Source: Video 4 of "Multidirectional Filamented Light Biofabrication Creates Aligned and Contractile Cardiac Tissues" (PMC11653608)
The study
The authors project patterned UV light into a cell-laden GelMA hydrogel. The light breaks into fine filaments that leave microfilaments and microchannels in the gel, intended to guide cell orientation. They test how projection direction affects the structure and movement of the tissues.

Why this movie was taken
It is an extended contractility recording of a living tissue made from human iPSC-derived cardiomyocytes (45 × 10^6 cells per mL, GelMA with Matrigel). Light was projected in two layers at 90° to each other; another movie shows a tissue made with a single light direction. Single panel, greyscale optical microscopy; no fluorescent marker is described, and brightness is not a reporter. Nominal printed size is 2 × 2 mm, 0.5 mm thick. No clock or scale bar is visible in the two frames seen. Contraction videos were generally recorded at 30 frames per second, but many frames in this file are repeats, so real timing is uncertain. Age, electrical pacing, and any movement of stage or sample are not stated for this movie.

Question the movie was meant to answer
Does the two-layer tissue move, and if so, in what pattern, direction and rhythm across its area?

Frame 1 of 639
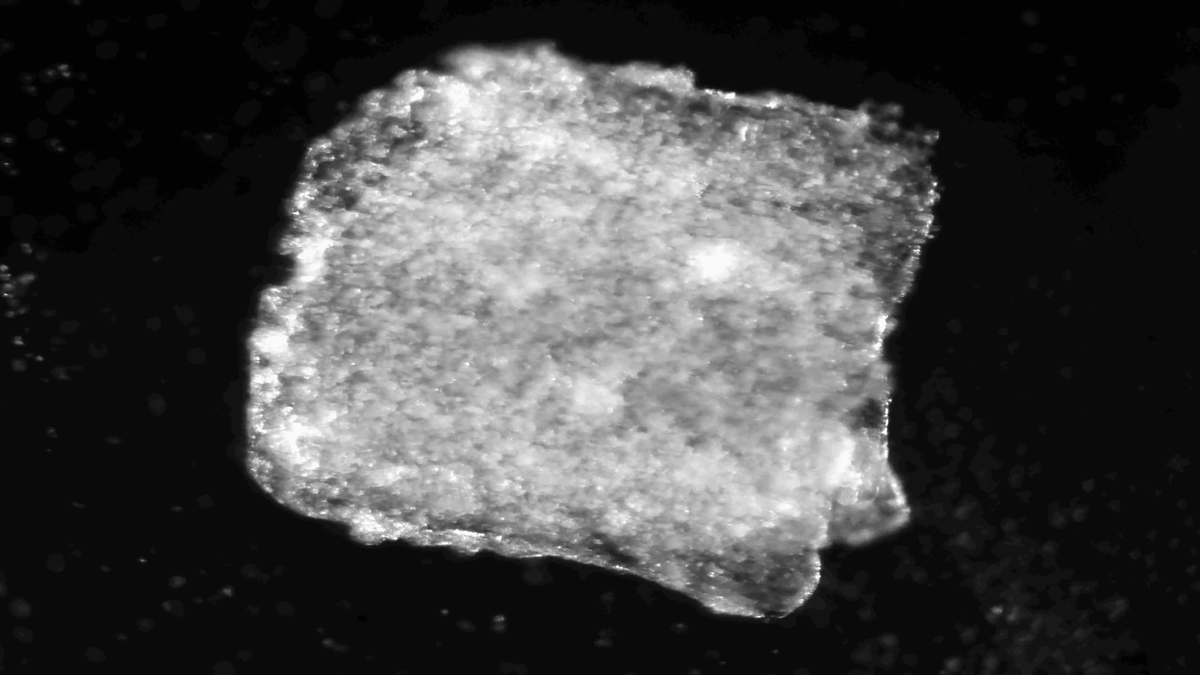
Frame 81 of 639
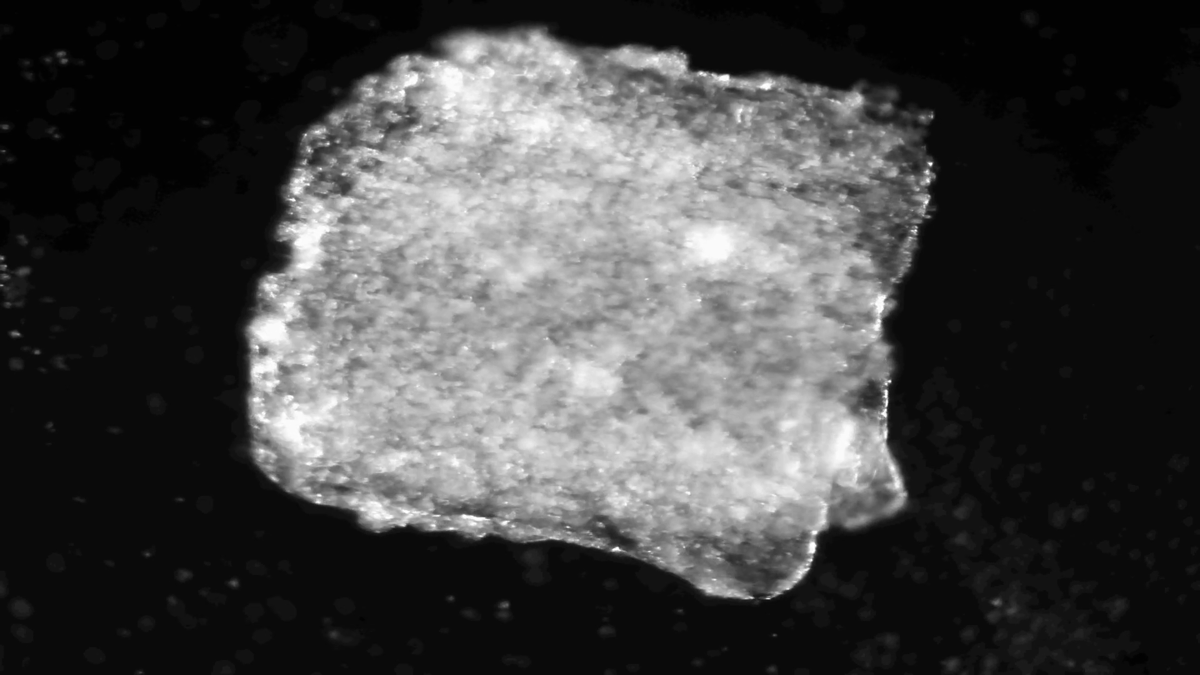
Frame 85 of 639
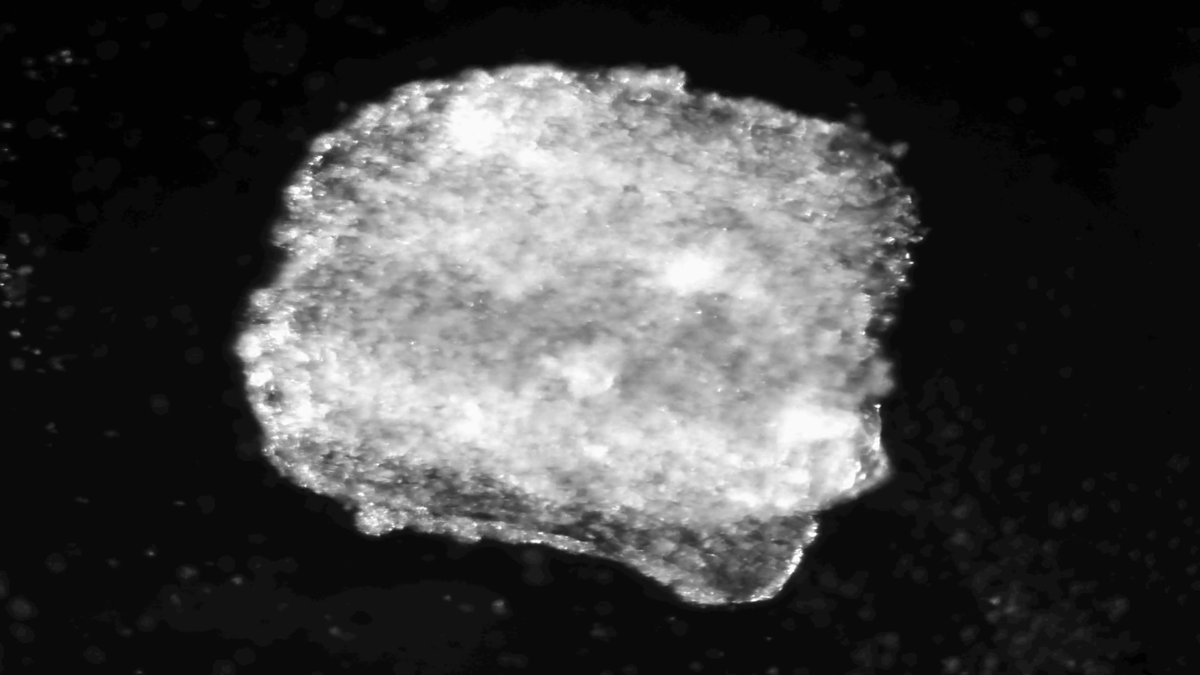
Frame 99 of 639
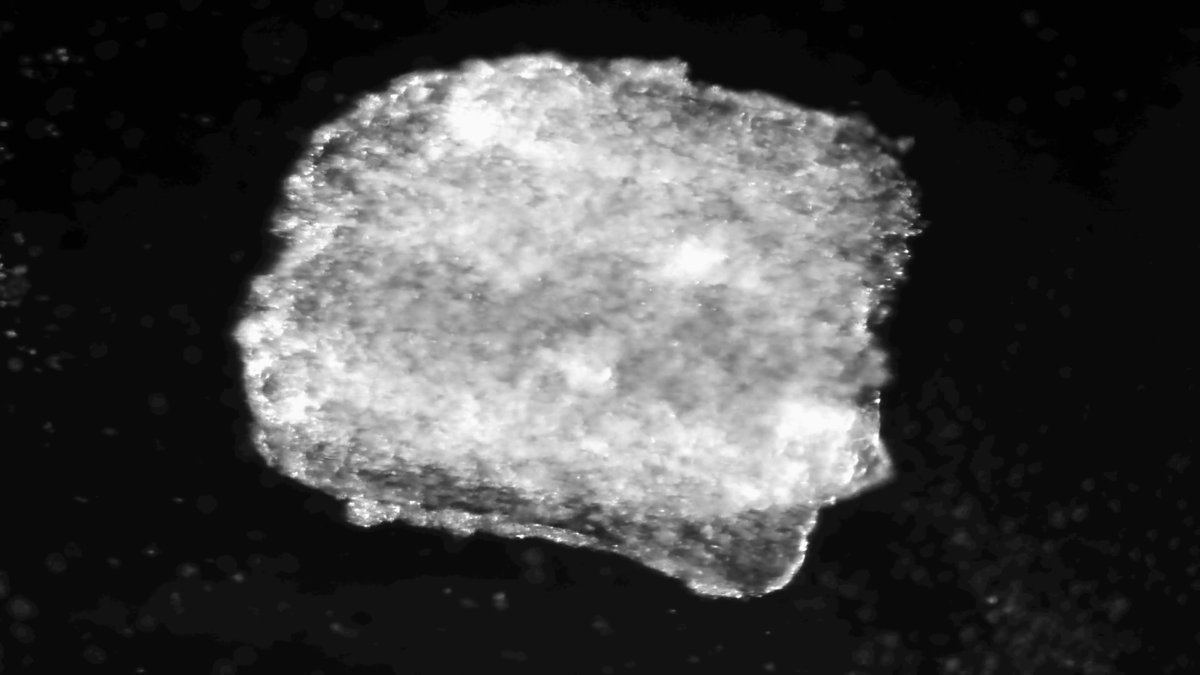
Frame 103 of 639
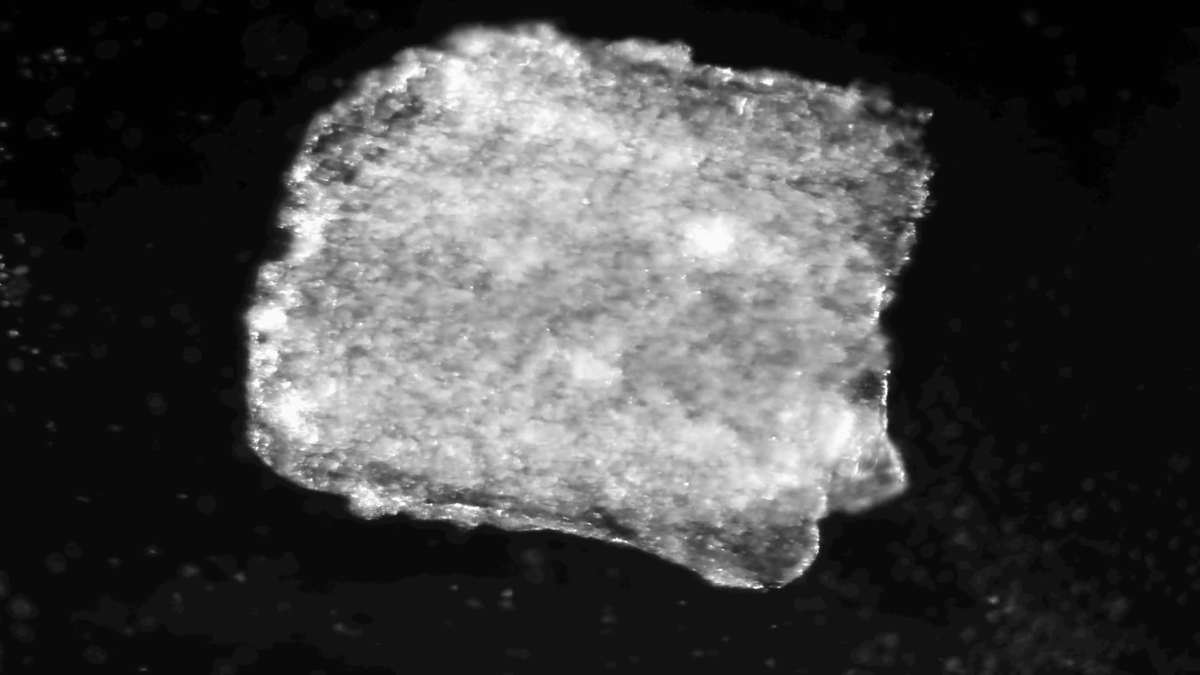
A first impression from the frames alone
The tissue walks one way through a stroke that does not retrace itself. At rest the lower rim lies farther toward the upper margin after every beat, and it stays put during diastole (compare rests at frames 1, 55, 128, 201, 256, 329, 402, 474, 529, 602). At peak (frames 19, 92, 219, 420, 620) the lower rim is almost where it was before the beat, while the upper body has been pulled toward it. The rim advances only as the sheet relaxes. It gathers first in beats two to ten and releases first in beats two and three, so the sheet does not return through the same postures. A slow swimmer or crawler needs such a loop, or asymmetric friction, to gain net distance. Travel points away from the edge that gathers first, the same direction as the apparent activation order, like a direct crawling wave. A rim that grips in systole and slips in relaxation would be an inchworm-like gait in a printed tissue not described as a walker. Propulsion by the tissue itself is a guess.

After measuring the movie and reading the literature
Beating heart tissue shifts one way, beat by beat
In one recording, a loose square of lab-grown human heart tissue slides about half a millimetre across its dish in steps that occur with its beats and almost not between them, but fluid around it drifts the same way, so the film cannot show whether the tissue propels itself.

The decisive tests of self-propulsion cannot be run here: no film blocks contraction, turns this tissue in the same dish, or stills the fluid, and travel appears in 0 of 2 other recordings of beating tissue.

What is seen is clear. In this one two-layer human cardiac tissue the lower rim advances in 9 of 9 complete beats, by 13-23 pixels each, and by 0-1 pixel between them; it covers 168 pixels by frame 602, roughly half a millimetre. Lower-right dish marks stay within a pixel and 247 of 452 debris tracks move less than 3 pixels, so the stage is not moving.

The stroke is broadly as described. In contraction the upper margin is pulled 25-45 pixels toward a rim that hardly moves at its middle; in relaxation the sheet goes forward. But the rim pivots, tissue near it slips back 6-9 pixels, and both ends slide forward in relaxation, so firm gripping is not shown. The postures differ on the way in and out, though the loop is small, and the order of gathering and release holds clearly only in beats 2 and 3 of the four measurable.

The loop does not explain the travel by itself. The single-direction tissue in Video S3 traced a larger loop in 7 of 7 beats and stayed within a pixel over 23 rests.

Fluid motion cuts both ways. For tissue force: 125 of 128 moving particles go less far per beat than the tissue, fluid ahead and to the far left lags the mid and right rim, and paths close in behind and spread ahead. Against it: all 128 drift toward the same margin, 49 of 51 far-left movers continue in late diastole while the tissue is parked, front-left fluid is nearly as fast as the tissue, 3 particles match or beat it, and fluid behind moves slightly early. A current also crosses the Video S3 dish without carrying its tissue, but that tissue may be attached. The calcium movie shows no travel, with smaller beats and unknown attachment.

I put tissue force as the main motor at about 50%, against beats loosening a sheet that a current or slope then carries. Cause and mechanism are untested.

In the passages, Figures 5, S11 and S12 and Video S6 that I looked at, the paper reports twisting, not net travel. Muscle-powered walkers using asymmetry are known; what may be new is an undesigned, legless cardiac sheet doing so. The practical point is that contraction arrows from this film include a whole-body step.

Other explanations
(1) Beat-released passive carry: friction holds the sheet in diastole, each beat loosens it and an ambient current moves it. FOR: diastolic same-way flow in 49 of 51 far-left movers, and front-left fluid nearly as fast as the tissue; fluid behind moves early; the S3 dish also has a drift in one main direction, to about 150-200 px on both sides. AGAINST: beating S3 tissue in that drift stays within 1 px; most nearby fluid is slower than, and front/side fluid later than, the rim. Not excluded: S3 may be attached, and flow above the focal plane is unseen. About 0.35.
(2) Beat-released sliding on a tilted dish: untestable here. About 0.1.
(3) The non-retracing loop as the cause: the only available test came out against it. S3 has larger loops in 7 of 7 beats (0.35-0.64) than S4 in 5 of 5 (0.018-0.145), with net motion of at most about 0.6 px per beat. So a loop is not sufficient; different shape, attachment and sampling mean it is not ruled out as a contributor. About 0.1.
(4) Classic inchworm, rim gripping in systole and slipping in relaxation: partly against. The rim pivots, the lower quarter slips back 6-9 px, and both ends slide forward in relaxation. Contact was never seen. About 0.1 as stated; overlaps the best explanation.
(5) Stage drift or edit: excluded by dish marks. Below 0.02.

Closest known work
Nearest opened: PMC9417571 (matched passages only). Same: muscle-powered bodies get net travel from asymmetry, with foot contact and friction important. Different: legged, designed, optically driven walkers. What is left as possibly new: an undesigned, legless, loose two-layer cardiac sheet stepping with spontaneous or unstated-pacing beats, if it is self-propelled.
Not opened, abstracts only: PMC4241991, reciprocal swimming in non-Newtonian fluid; PMC10477847, sheet crawling by broken friction symmetry, magnetic; PMC7560679, hydrogel crawling by shape change and friction modulation, no cells.
Cardiomyocyte walkers and free-moving GelMA cardiac sheets are a recalled lead; two targeted searches did not return them, so novelty is not established.

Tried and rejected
Debris registration script failed on an unsupported argument. Left and bottom-left template tracking lost lock (cc to about 0.1) and was replaced by particle tracking. Width-height loops were a few pixels and inconsistent. Upper-margin columns saturate on leaving the frame, limiting height to beats 1-4. First shape loops did not close (1.3-1.55 px rms) and were recomputed after removing linear drift. My earlier argument that the tissue outpaces the drift twofold was dropped: that used late-diastole flow only; over full beats the far-left particle/tissue ratio is median 0.69, and front-left 0.89. S8 as a turned-tissue test: patches return within 0.4 px in y and x except the top flap (-1.5 px in x) by the last frame, so no body travel, but beats are smaller, and attachment, pacing and identity are unproven.

